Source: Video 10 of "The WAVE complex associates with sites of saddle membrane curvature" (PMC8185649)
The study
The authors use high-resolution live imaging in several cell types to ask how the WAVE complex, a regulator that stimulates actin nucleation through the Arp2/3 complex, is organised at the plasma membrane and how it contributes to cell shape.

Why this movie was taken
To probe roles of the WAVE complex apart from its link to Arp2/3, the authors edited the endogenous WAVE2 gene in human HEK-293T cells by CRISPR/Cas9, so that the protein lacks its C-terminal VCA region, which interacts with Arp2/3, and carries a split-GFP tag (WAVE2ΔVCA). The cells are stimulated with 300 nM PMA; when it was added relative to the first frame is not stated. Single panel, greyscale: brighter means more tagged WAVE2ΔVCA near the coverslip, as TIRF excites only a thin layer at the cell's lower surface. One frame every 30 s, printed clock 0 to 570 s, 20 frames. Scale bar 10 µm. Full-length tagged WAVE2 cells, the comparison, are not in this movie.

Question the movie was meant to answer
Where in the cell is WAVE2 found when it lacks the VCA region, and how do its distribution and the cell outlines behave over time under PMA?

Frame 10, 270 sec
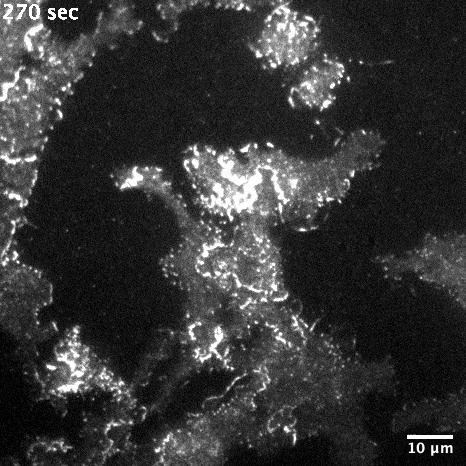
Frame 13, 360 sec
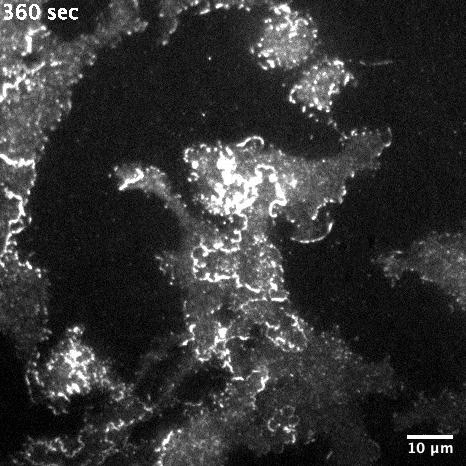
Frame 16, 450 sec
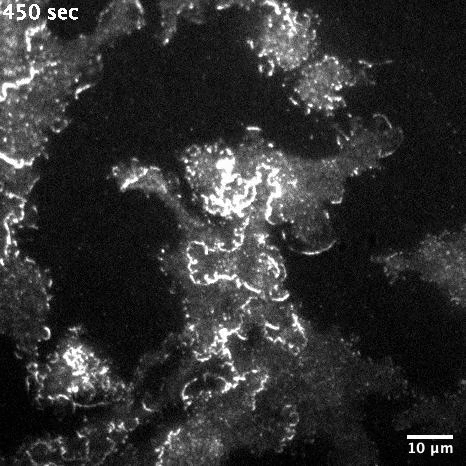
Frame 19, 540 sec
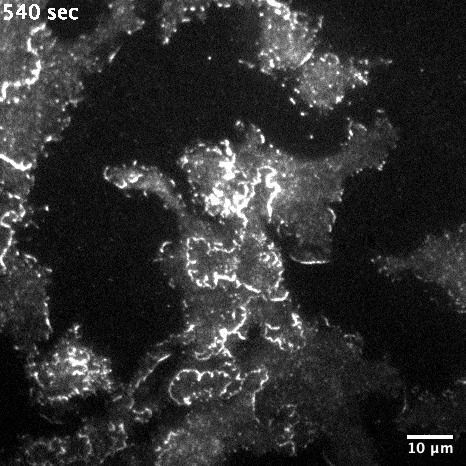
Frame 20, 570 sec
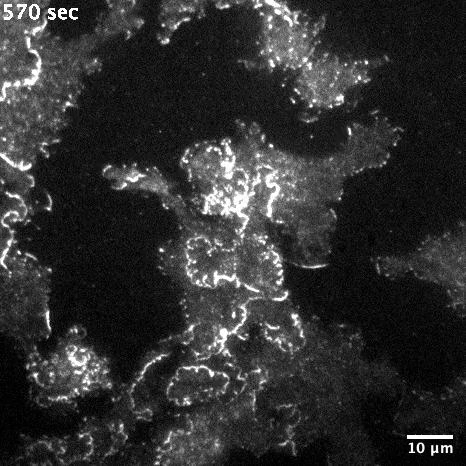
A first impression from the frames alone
The lobe-bearing cell loses its ventral WAVE2ΔVCA puncta around the time its tip arc re-forms. Seen: up to about 240-270 s many bright puncta dot this cell's basal surface. From about 300 to 360 s they become sparse and the basal signal looks nearly smooth, while a bright continuous arc re-forms on the lobe and lasts to the end. The adjacent brightest cell keeps its dense patches over the same interval, so bleaching or a field-wide focus change is a poor explanation. Inference: ventral clusters and edge arcs may draw on one limited pool, or a switch in cell state (spreading, Rac polarisation) may dissolve ventral clusters and favour edge assembly. Either would be partitioning of the complex that needs no VCA. The notes follow the arc but not this change in the cell body.

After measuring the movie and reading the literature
Bottom-surface WAVE2 dots thin in some cells
In one movie of human cells with a shortened WAVE2 protein, bright dots on the underside thin out in 3 of about 11 sampled cell areas, including a cell with a bright edge arc, but the arc was there before the dots thinned, and fading plus a local loss of contact with the glass could still explain much of the change.

Some needed tests cannot be run: no membrane dye, no way to follow molecules, no full-length movie, and one frame every 30 s. The cause of the change is therefore untested.

WAVE2 normally marks the advancing rim. The shortened form here still makes edge arcs, junction-like lines and dots on the cell's underside. The first reader saw one lobe-bearing cell become smooth underneath as its arc re-formed.

The smoothing is there. Strong dots in the cell's core fell from 7.9 to 2.6 per frame, stepping near 270 s. Part of it is fading: once the cell's own diffuse signal is allowed for, the bright area falls from 7.2% to 3.5%, about half. Dimming plus blur predicts 2.6 to 4.2%, against 1.9% seen, with single predicted frames as low as 1.3%. A local optical change, such as the membrane lifting from the glass, is not excluded. Uniform blur is unlikely, since the same cell's junction strip keeps more signal than blur allows.

Two other areas, left-lower and lower-right, also fall to about half, making 3 of 12 sampled areas; the lower-right loss is wholly matched by dimming and blur. Eight change less or not at all and one gains. So the event is neither special to the arc-bearing cell nor general.

The arc does not follow the loss. It is clear from 150 s while dots are dense; both are low at 270 s; it brightens at 300 s and then settles back. The relation between arc and dots is weakly positive (rho +0.44, p = 0.06), not the negative one expected if they shared a limited pool, though an unseen cytosolic pool remains possible.

I tested spreading as the cause and do not keep it. The target clearly grows, but the other two losing areas grow little (1.12 and 1.07), no more than an area that loses nothing (1.08). The best reading is modest: in a few areas short-lived ventral assemblies become rarer or weaker, with fading adding to the impression. Whether they dissolve or move is unknown.

The paper reports edge localisation only. I viewed Figure S5, whose panels match frames 10, 12, 14 and 16 by eye and so omit the dotted period; its full-length row is one different, smoother cell. No supplementary documents exist. Videos 1, 8 and 9 use other cells and labels. Transient WAVE patches and ventral actin spots are known elsewhere. What remains new is small: the thinning of these dots beside persistent arcs in one field. A membrane dye in TIRF, faster frames and full-length cells would settle it.

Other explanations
1. Local optical change: dimming plus basal membrane lifting or local defocus (about 30%). For: diffuse signal falls 18-26% in exactly the 3 losing areas; dimming plus blur matches the lower-right cell fully and approaches the target; target and left-lower step together at frame 10, lower-right drops there too though its best single step is frame 13. Against: junction strip, upper-left, right-edge and centre-right areas beat the blur prediction; field-wide 99.5th percentile does not fall, so it must be local. The filament ROI that I first used as a focus standard is valid only before a neighbour grows into it; up to frame 15 it shows no drop.
2. Limited pool feeding the arc (about 5%). Against: arc and dense puncta coexist at 150-210 s, both dip at 270 s, weakly positive relation, no lasting arc gain. For: arc brightens at 300 s just after the drop. Unseen cytosolic pool not excluded.
3. Cell-state or Rac switch, including spreading (about 15%). For: 3 areas change within about 90 s of each other; more edge arcs in this cell at 330-420 s by eye. Against: no Rac reporter, arcs occur earlier, no step in field area growth at 270 s, spreading does not separate losing from non-losing areas.
4. PMA addition near 270 s (about 5%). Figure S5C '0 min' resembles frame 10 by eye; time of addition not stated; no step in drift or area.

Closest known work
Nearest opened: PMC8185649 (source, opened): same cell and construct, edge arcs reported; WAVE rings that look like puncta in conventional TIRF appear when F-actin is inhibited. Different: no account of ventral puncta in HEK-293T over time. PMC7425996 (opened, passages): Scar patches in Dictyostelium last 8 s for wild type and longer without phosphorylation; same idea of transient complex patches with regulated lifetime, different organism, at pseudopod edges. PMC3206032 (opened, passages): transient ventral F-actin spots and waves in U2OS; same surface, different molecules. PMC4370635 (abstract opening only): WAVE-dependent ventral rosettes. Left as new: only that ventral WAVE2ΔVCA puncta become sparse in 3 of 12 sampled areas of one field while edge arcs persist. My search reached titles and abstracts of open papers only.

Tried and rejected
Limited-pool trade-off: no negative relation. Event specific to the arc-bearing cell: two other areas behave alike. Spreading as cause: 1 of 3 losing areas clearly spreads, and a non-losing area grows as much as the other two. Claim that optical effects are excluded: narrowed after the combined dimming-plus-blur test. Threshold of 15 grey levels: target ratio only 0.67 because noise peaks enter. First arc trace picked wrong pixels; replaced with tip rows set by eye. Infinite standard deviation in one ROI in a check not used. Tile survey: 18 of 89 in-cell tiles fall below half (low-ratio tiles mostly dim). Tracking puncta to the edge not attempted: 30 s sampling and low correlation.

